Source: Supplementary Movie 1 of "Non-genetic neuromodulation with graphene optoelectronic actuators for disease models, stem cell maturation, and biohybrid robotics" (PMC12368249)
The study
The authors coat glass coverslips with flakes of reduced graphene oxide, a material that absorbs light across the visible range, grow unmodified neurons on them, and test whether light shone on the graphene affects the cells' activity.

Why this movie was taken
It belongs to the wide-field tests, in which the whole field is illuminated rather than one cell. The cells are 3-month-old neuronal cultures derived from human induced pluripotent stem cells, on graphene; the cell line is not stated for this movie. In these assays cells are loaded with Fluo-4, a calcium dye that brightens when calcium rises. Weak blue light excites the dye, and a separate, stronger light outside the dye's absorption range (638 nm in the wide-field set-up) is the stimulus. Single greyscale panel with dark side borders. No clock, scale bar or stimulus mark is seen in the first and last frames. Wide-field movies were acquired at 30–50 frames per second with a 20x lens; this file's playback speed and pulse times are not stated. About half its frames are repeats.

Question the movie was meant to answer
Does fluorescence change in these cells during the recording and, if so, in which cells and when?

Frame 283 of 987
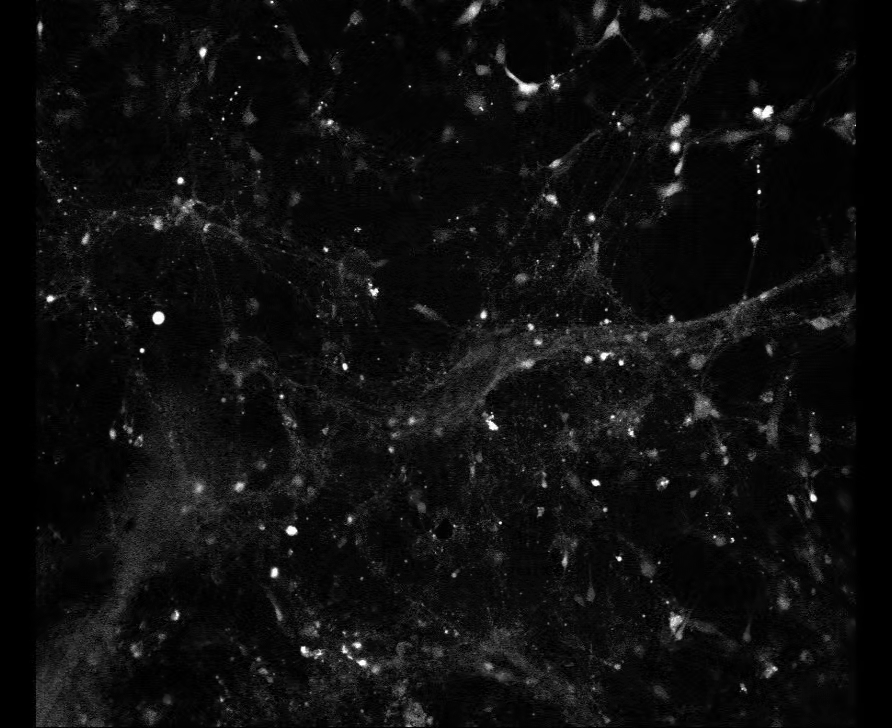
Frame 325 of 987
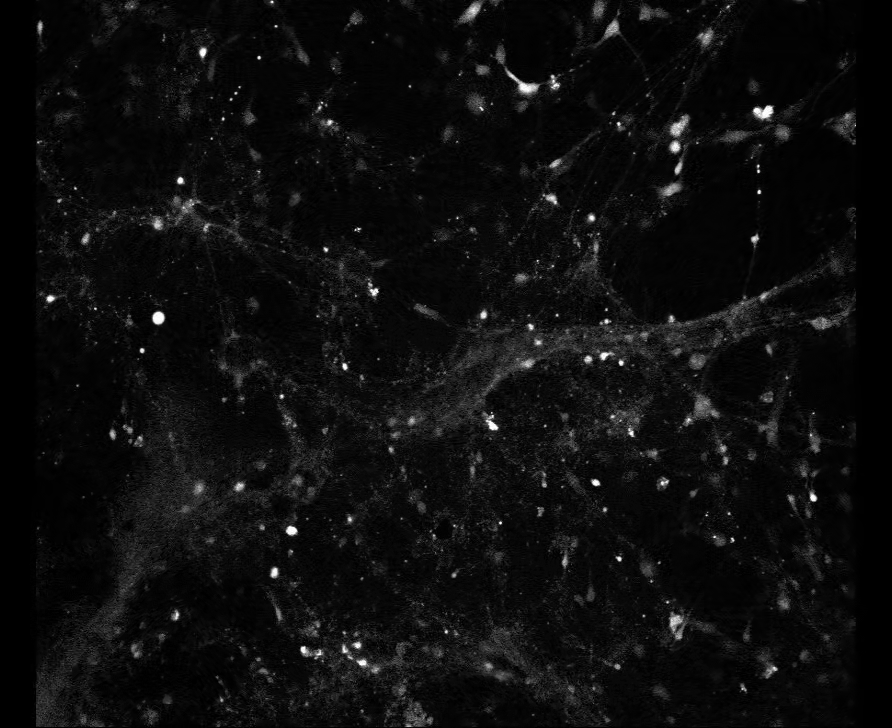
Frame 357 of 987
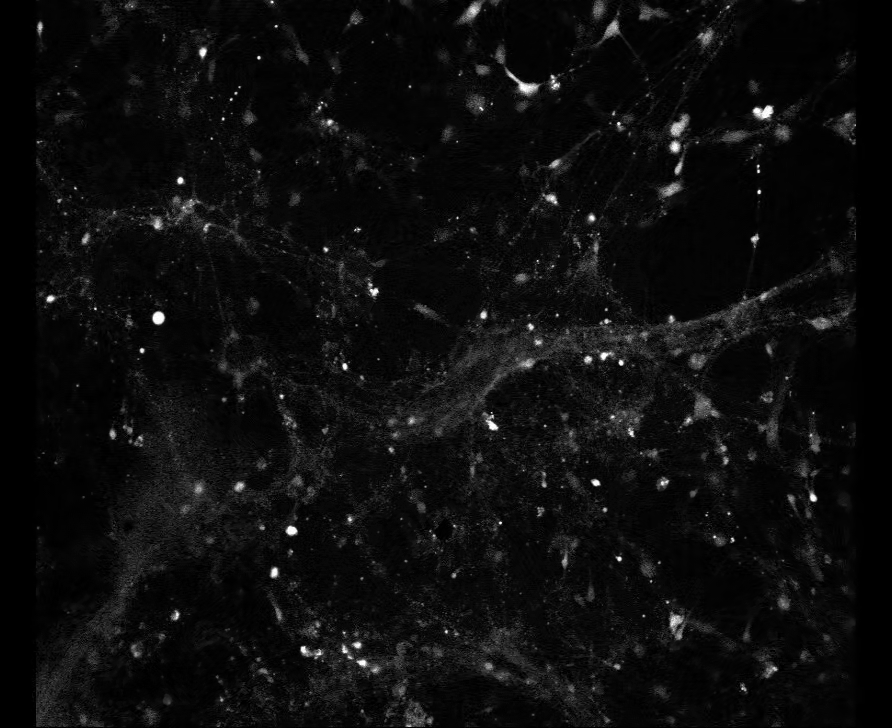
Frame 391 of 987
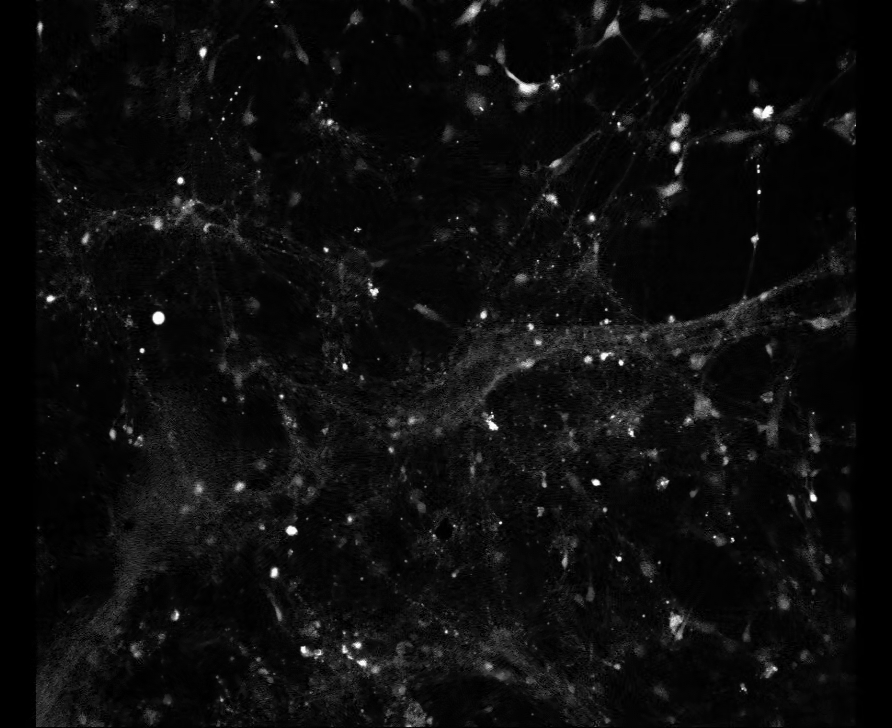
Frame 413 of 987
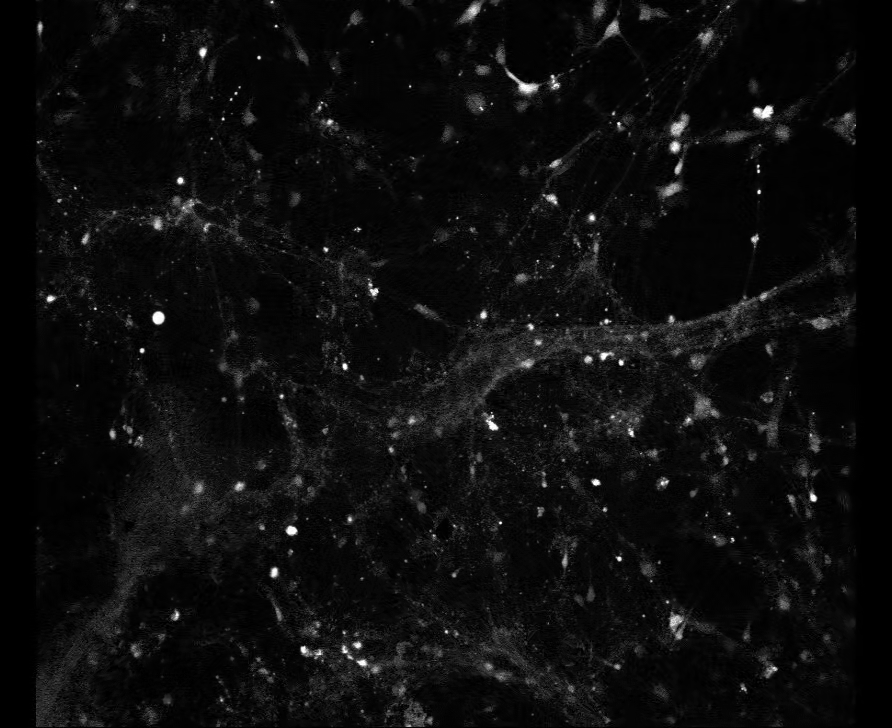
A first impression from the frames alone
Twelve clocked, light-like rises in one neurite mass, then permanent silence. My notes record onsets at 251, 283, 317, 351, 383, 417, 451, 483, 517, 551, 583 and 617. The intervals repeat as 32, 34, 34, which is a 33.3-frame period sampled on a file with repeated frames. The raised state is visible in the sheets at 254, 451 and 620. About 250 quiet frames precede the train, and a thirteenth beat near 650 is missing. Spontaneous bursting in neurons usually varies in interval and does not stop for good after a set number, so an external pulse train is the likely clock (inference). Whether calcium entry in the neurons adds to the signal is open.

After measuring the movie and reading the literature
Twelve 1-Hz flashes follow the lamp
Twelve brightenings exactly one second apart match the red-light pulses already plotted in the paper; they reach almost the whole picture and, weakly, the authors' cell-free control region, so some of the signal may be lamp light rather than nerve-cell calcium, but the decisive controls do not exist for this movie.

Not testable here: no dye-free, cell-free, bare-glass, TTX or excitation-off recording exists for this movie, so what carries the signal stays unproven.

Human neurons on graphene, loaded with a calcium dye, were pulsed with red light. The first reader saw twelve regular brightenings in one hazy neurite mass, then silence, and guessed an external clock. All 12 of 12 onsets are where listed; nothing moves; sham windows give nothing. The clock is known: Fig. 3g shows twelve light ticks above twelve spikes, and the raw table in the peer-review file has one 30-ms sample per movie frame and a 1.001-s period. The silence is the end of the train. This is ordinary and already plotted.

The spread is wider than described. The mass and band respond most, but 95.5% of 2,295 tiles rise, and cell-poor areas switch on and off with the same course as the mass. The event is a plateau of about 185 ms with almost no tail in the mass.

A reviewer suspected light artefacts; the authors answered that a cell-free background does not change. In their own table it rises in 12 of 12 pulses, by about 2.8 counts against local baselines (p=0.0005); 33 sham windows average zero (hand-transcribed). The rise is below single-sample noise, so the plotted trace looks flat. This contradicts 'no change' but does not prove lamp leakage, because blurred cell fluorescence could reach that region.

Several measurements go against a purely optical reading. The stated pulse is 2-5 ms, far shorter than the plateau. Cells bright at rest rarely stand out (4 of 292 outside the mass, 2 of 46 inside), but a search not limited to them finds 124 local rise peaks, 64 of them dim at rest, and none in sham. The 57 outside the mass keep a small tail, 7-16% of peak, as calcium might; video compression could also do this, since a smaller rise appears just before onset. The mass grows through the train (p=0.02) while the cell-poor field does not detectably (p=0.31); the difference is modest (p=0.03).

The simplest account (inference) is a mixture: a field-wide, lamp-locked optical part plus a local part that may be calcium. I put a substantial optical part at about 0.5-0.55. The nearest other paper opened measures such artefacts with stimulus-only trials and subtracts them.

Verdict: observation confirmed in one movie but too narrow in space; clock supported and in the source paper; mechanism open. The two other movies opened cannot test it.

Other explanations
1. Evoked calcium as the main carrier, with blur (authors' reading): about 0.4; that it contributes somewhere: about 0.6. For: points a-d above; the authors report no light response on control coverslips, for other cultures. Against: near-zero tail in mass and band, rise in nearly every tile, pulse-locked rise in the background ROI. Blurred fluorescence could also reach that ROI, so this is not decisive.
2. Spontaneous bursting: about 0.01. Against: 1.001-s period, printed light ticks.
3. Compression, splicing or movement as cause of the train: below 0.02. Frame-difference disturbances recur about every 150 frames, no shift, same pulses in the raw table. Compression may still shape small near-black rises and tails in the movie.
4. Heating or lamp drift as the cause of growth: untested.

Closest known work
PMC12368249 (source, opened): same recording, same twelve spikes, read as calcium; the artefact concern is already printed by a reviewer. Left as new: only the measurement that the background column and the cell-poor field rise with the pulses.
PMC6466639 (nearest other paper; passages read): stimulus light gives image-count increases during light-on, measured with stimulus-only trials and subtracted. Same kind of effect; differs in opsin, dye, wavelengths, confined to one frame, and controlled.
PMC11727817 (passages read): Fluo-4 AM in brain slices, fast neuronal signals of 1-3% declining about 8%/s, blocked by TTX. Same dye; different preparation and electrical stimulus trains.
PMC9599383 (passages read): graphene-optrode review citing Savchenko 2018; no test of this artefact in those passages.
PMC12636067 (abstract only): non-genetic photostimulation of hiPSC neurons with plasmonic nanopyramids.

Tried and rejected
Movement: none. Sham windows: 0 false positives in tiles (12 windows) and in local peaks. Slow tails: near zero in mass and band, but present at 57 local spots outside it, which goes against a purely optical reading. A blind search for slow steps found one cell near x=570, y=687 rising around frames 215 and 870, matching the printed astrocyte's timing; it also shows a pulse-locked rise in 12 of 12 pulses (3.2 levels; neighbours 2.4, also 12 of 12), so most of that rise is not specific to the cell. A first background statistic used a hastily typed off-pulse list; retyped and rerun with all and then local baselines, same result. The bright-at-rest spot test alone was too narrow and was supplemented. Glare from the mass as sole source of the far-field rise: disfavoured, not excluded (difference in growth p=0.03). The authors' ROIs were not located in the image.

